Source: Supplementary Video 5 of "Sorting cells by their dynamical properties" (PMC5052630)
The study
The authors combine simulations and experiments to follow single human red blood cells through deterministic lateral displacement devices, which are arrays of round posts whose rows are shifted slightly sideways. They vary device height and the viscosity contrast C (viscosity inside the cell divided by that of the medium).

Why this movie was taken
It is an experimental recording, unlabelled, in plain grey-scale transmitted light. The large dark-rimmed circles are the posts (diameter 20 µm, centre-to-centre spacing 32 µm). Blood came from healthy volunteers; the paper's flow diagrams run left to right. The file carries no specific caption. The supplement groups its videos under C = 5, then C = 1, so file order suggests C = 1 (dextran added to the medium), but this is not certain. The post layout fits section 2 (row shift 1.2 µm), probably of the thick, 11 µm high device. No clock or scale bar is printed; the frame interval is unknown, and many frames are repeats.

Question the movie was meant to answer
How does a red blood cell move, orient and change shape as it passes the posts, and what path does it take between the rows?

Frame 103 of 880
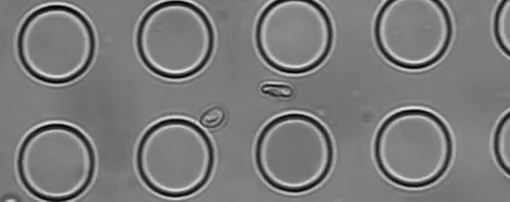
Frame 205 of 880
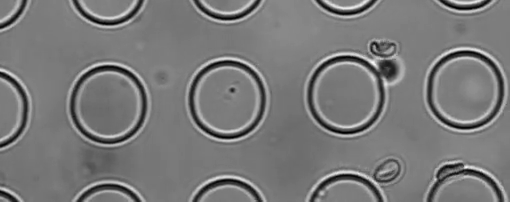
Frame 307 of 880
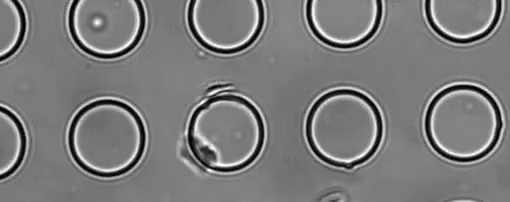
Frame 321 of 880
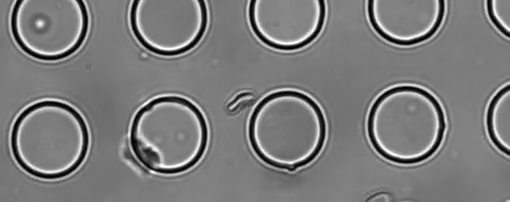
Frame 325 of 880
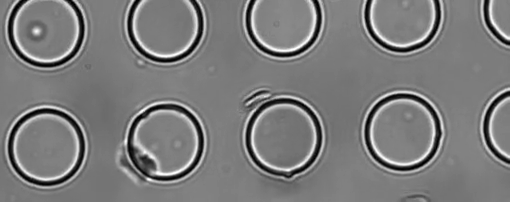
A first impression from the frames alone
A three-lobed folded shape recurs at the same flow phase, near either post row, and may bear on which viscosity contrast was used. Seen: the cell is compact and three-lobed just behind an upper post at frame 24, then again past lower posts at 392, 645 and 753, with the last two nearly identical. The lobed state therefore appears before the slow deep orbit and on the opposite side of the lane. Known: in simple shear, lobed red-cell shapes are associated with a relatively viscous interior, while a matched or thicker medium favours smooth cells with circulating membrane. Inference: repeated lobing and turning over fit C = 5 better than the C = 1 suggested by file order. The smooth ovals in the same medium pull the other way, and the strongly varying flow between posts could fold a cell at either contrast.

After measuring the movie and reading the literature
Red cell folds into three lobes behind posts
One red blood cell folded into a three-lobed shape behind each of the last six posts it was seen to leave, something the source paper already shows and ties to a thickened medium, the opposite of what the first reader inferred.

A red blood cell carried through an array of posts is sheared as it squeezes past each one. The reader saw the tracked cell become three-lobed just behind posts on either side of the lane, and took this to favour a viscous interior (C = 5) over matched viscosities (C = 1).

What could not be tested comes first. The medium is not printed, no C = 5 recording follows a matched path in the same section, and membrane circulation cannot be seen without a mark. Cause and mechanism are therefore inferred.

The observation holds, for one cell. The clear three-lobed shape follows 6 of the last 6 lower posts the cell leaves, and 2 early upper posts, out of about 31 posts passed. In between, folds are irregular: two-lobed, C-shaped, merely bent, or absent. Where measured, it sits about 33-57 degrees past the crown, mirrored on the upper row. The last three exits are close copies (correlation 0.73-0.85; other phases reach at most 0.40), but earlier ones are not (0.61 down to 0.23). The cell is a club between posts, lies flat on the crown, and a bump from its middle becomes the tail, which looks like folding rather than rigid turning.

The viscosity inference is not supported. Fig. 6b, labelled viscosity contrast 1, shows this sequence, and the text calls these 'trilobe RBC shapes'. The supplement lists three C = 5 videos, then two at C = 1; the measured shifts and behaviour of the other files fit that order, leaving this as the C = 1 experiment. In the C = 5 experiment 0 of 5 cell tracks repeat the trilobe, although cells there also bend at exits, and that recording is from a different section.

Several results weigh against certainty. The cell does not swap rows, as Fig. 3b predicts for C = 1, but C = 5 cells in section 2 swap only about every 30 posts (Fig. 2b), so this stretch barely discriminates. The simulated C = 1 cell is smoother in outline than the simulated C = 5 cells, partly because posts hide parts of the cell. Oval cells share the medium. And the supplement names section 4 (2.0 um) while this movie measures 1.33 um, nearest section 2. I keep C = 1 at about 88%.

The nearest opened papers are the source itself and PMC8303182, which reports reversible folding in obstacle arrays. What is left as new is a count and a phase from a single cell.

Verdict: real, already in the source paper, and tied there to C = 1, not C = 5.

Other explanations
1. The movie is C = 5, the reader's inference (about 10%). For: simple-shear knowledge cited by the reader, not found in my searches; simulation outline solidity is lower at C = 5 (s2: minimum 0.80, 3% of frames below 0.9; s4: minimum 0.74, 23%) than at C = 1 (s5: minimum 0.90, 0%), although in s2 the lowest values fall where a post hides part of the cell; the caption mismatch and start position above. Against: Fig. 6b, the trilobe sentence, the order of videos.
2. Diverging flow behind any post folds cells at either contrast (about 25% as main cause). For: one phase on both rows; C = 5 cells also bend at exits. Against: 0 of 5 C = 5 tracks repeat the trilobe; ovals pass the same posts unfolded. Section not matched.
3. Cell differences in stiffness or orientation decide which cells lobe (about 35% as contributor). For: ovals and lobed cell in the same frames. Another folded cell appears at the top edge at 359-367, so the tracked cell is not the only one. Untested: stiffness.
4. Rigid tumbling seen edge-on (below 10%). Against: a bump rises from the middle of the flattened cell and becomes the tail (631-651, 735-757) and the club returns to the same tilt.
5. Optical artefact (below 3%).

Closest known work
PMC5052630 (source, opened): the same phenomenon, trilobes beside posts at C = 1, in Fig. 6b and text. Left as new: only a per-post count and phase from one cell.
PMC8303182 (opened, keyword passages): obstacle arrays fold red cells reversibly into characteristic shapes in and just after the array; no viscosity-contrast comparison or post-phase in the passages read.
PMC6630740 (search abstract only): simulated red cells in DLD arrays; no trilobes mentioned there.
PMC8767062 (search abstract only): single red cells in simple shear in a more viscous medium; no posts.
Papers on lobed cells at high contrast in simple shear were not found in my four searches (36 and 34 returned none), so that premise is untested here.

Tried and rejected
Outline solidity as a lobing score in simulations: confounded by posts and view angle; it ran against my reading and is reported. Absence of lane swapping as proof of C = 1: rejected, since the stretch is only about one C = 5 swap period. Automatic lattice tracking: jumps up to 400 px, replaced by phase tracking, which still has two gaps and treats the post spacing as fixed. Automatic cell crops lost the cell in places; whole frames used instead. Identity of this recording with Fig. 6b: similar by eye, including the tailed triangle at 503-507, but focus differs and it could not be compared numerically, so not claimed.

